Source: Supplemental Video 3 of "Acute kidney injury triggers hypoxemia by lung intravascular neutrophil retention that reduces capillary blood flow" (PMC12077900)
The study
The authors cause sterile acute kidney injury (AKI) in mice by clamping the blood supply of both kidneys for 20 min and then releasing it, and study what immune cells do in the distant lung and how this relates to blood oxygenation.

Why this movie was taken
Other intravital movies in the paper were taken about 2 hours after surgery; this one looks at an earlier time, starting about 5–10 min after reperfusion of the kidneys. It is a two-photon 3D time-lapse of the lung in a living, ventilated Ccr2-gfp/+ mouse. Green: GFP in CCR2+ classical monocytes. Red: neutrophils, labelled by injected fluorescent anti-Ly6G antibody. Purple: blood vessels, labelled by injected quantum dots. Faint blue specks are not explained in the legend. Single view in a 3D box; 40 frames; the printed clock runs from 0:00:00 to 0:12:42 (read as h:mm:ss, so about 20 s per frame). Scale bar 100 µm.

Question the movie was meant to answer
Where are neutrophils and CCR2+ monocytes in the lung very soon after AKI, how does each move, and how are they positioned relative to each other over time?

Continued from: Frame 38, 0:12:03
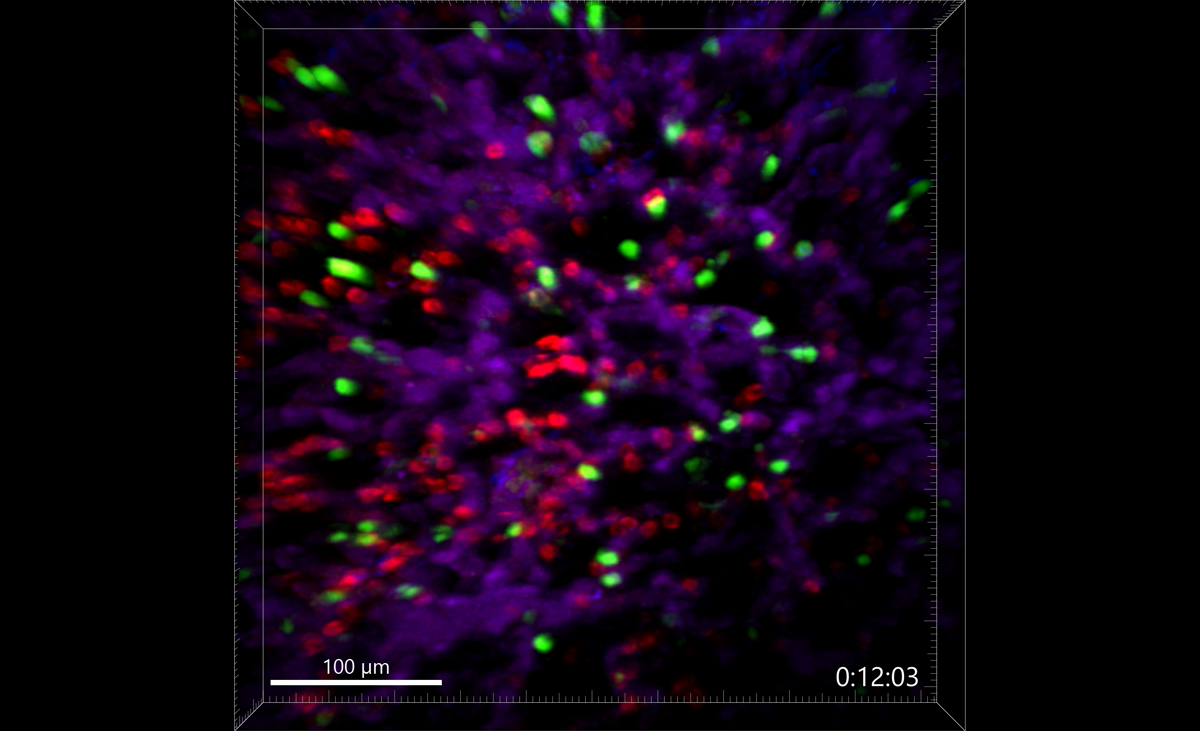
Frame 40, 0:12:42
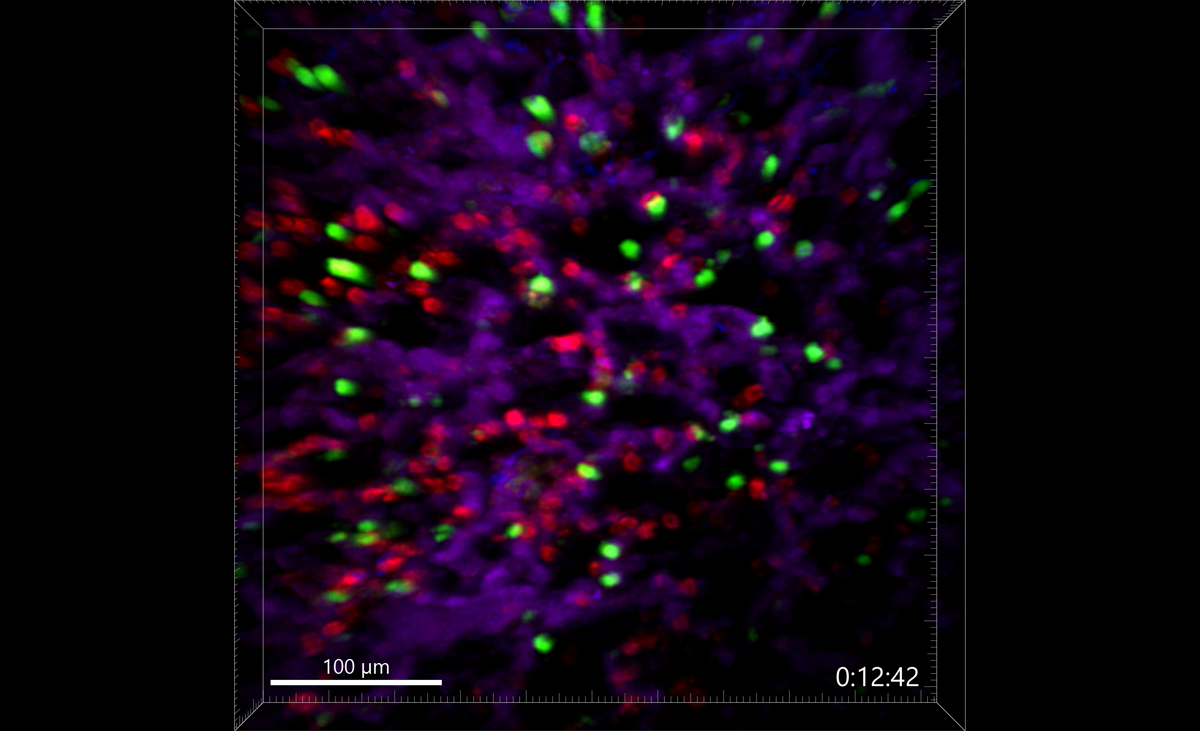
Neutrophil clusters in these lung capillaries can break up as fast as they form. The packed site described in my last note loses its two lower cells by 0:12:23, leaving neutrophil signal only at its upper end. That cluster was therefore a brief hold-up, probably a queue that cleared, rather than a growing focus. Neutrophil signal then lines the neighbouring capillary by 0:12:42, but the 20 s gap hides whether the same cells moved there.

CCR2+ monocytes show the same stop-and-go. A drawn-out GFP signal brightens at 0:12:23, perhaps two cells, then only a compact one remains. Another spreads among neutrophils before a single rounder cell stays. Elsewhere a neutrophil lies close against a settled monocyte at 0:12:23 and, if it is the same cell, about 13 µm farther off by 0:12:42, while the monocyte holds.

Across nearly 13 minutes, both cell types share the capillary bed and often meet, with either arriving first. One held monocyte gathered a neutrophil chain before both were lost. Many cells stay put, but no tissue-wide accumulation is clear, and proximity alone neither guarantees nor explains retention.

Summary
The lung's narrow capillaries act as a reversible holding network for leukocytes. At 0:00:00, minutes after kidney reperfusion, many neutrophils and CCR2+ monocytes already lie along or near perfused vessels. Roughly 40–45% of the initial positions of each type stay occupied at essentially every time point to 0:12:42, consistent with adhesion or mechanical trapping, while others come and go.

Between 0:01:38 and 0:02:56 one monocyte stretches, travels about 30 µm and stops beside a neutrophil. From 0:04:33 a neutrophil-lined segment holds another monocyte for about a minute before it is drawn out and lost. By 0:06:31 a neutrophil occupies a site vacated by a monocyte. From 0:06:50 neutrophils line up against a held monocyte; at 0:08:48 monocyte and lead neutrophil have moved forward together, and both are gone by 0:09:07. A neutrophil cluster builds between 0:11:04 and 0:12:03 without a visible monocyte and is breaking up by 0:12:23.

The movie therefore shows stable residents plus continual exchange. Neutrophil and monocyte numbers stay level, although fading vessel dye warns that a small change could be missed. Brief stays fit weak adhesion or partial obstruction, but the forces and molecules involved are not visible.

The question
Partly answered. Both cell types are in the capillary-rich lung from 0:00:00; neutrophils are denser in one half, while monocytes are more dispersed. The two types are about equally likely to keep their sites. Mobile monocytes creep, stretch or appear and vanish between time points; mobile neutrophils hop, squeeze and form temporary rows or clusters (0:02:56, 0:08:48, 0:12:03).

Monocytes lie near neutrophils somewhat more often than chance placement predicts, though shared vessels, depth overlap and mixed signal could contribute. Either cell can arrive first (0:04:33, 0:06:50). One monocyte headed a short neutrophil train, the arrangement a commentary on this study describes after AKI (PMC12077883). It was not general: neutrophil numbers around the monocytes that never moved stayed flat, and other monocytes stopped alone or lost their neighbours. The 20 s gaps leave some identities uncertain. The paper's sham movie shows far fewer neutrophils than its AKI movie, but both were taken at 2 hours in another imaging mode; with no sham or pre-injury view at this early time, this movie cannot attribute the behaviour to AKI.

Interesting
1. Some capillary sites are reused. Neutrophils occupy one at 0:02:56 and 0:07:10, are absent at 0:10:25, and occupy it again at 0:12:42. A far-edge site holds a monocyte to 0:06:31, another at 0:10:45 and a neutrophil at 0:11:04. This could mark constrictions or adhesive endothelium. Reuse is fairly sure; the cause is not. Faster imaging with vessel-diameter measurement, then integrin or selectin blockade, could separate the two.

2. Some monocytes advance in steps rather than by steady creep. One probable single cell moves about 5 µm at 0:04:14–0:04:33, holds for nearly six minutes, then moves about 5 µm more from 0:10:25 to 0:11:04, while the field as a whole does not drift. It may be released stepwise from a tight fit or surveying endothelium. Confidence in the steps is good, in the cause low; 3D tracking with integrin blockade would test this, and Ly6C/CX3CR1 labelling would refine its identity.

3. A few dim bodies with mixed signal persist throughout, one with a bright monocyte beside it at 0:12:42. They may be autofluorescent macrophages, phagocytes holding labelled neutrophil material, or overlapping cells. Confidence in identity is low. Unlabelled controls, spectral imaging and macrophage markers could distinguish them.

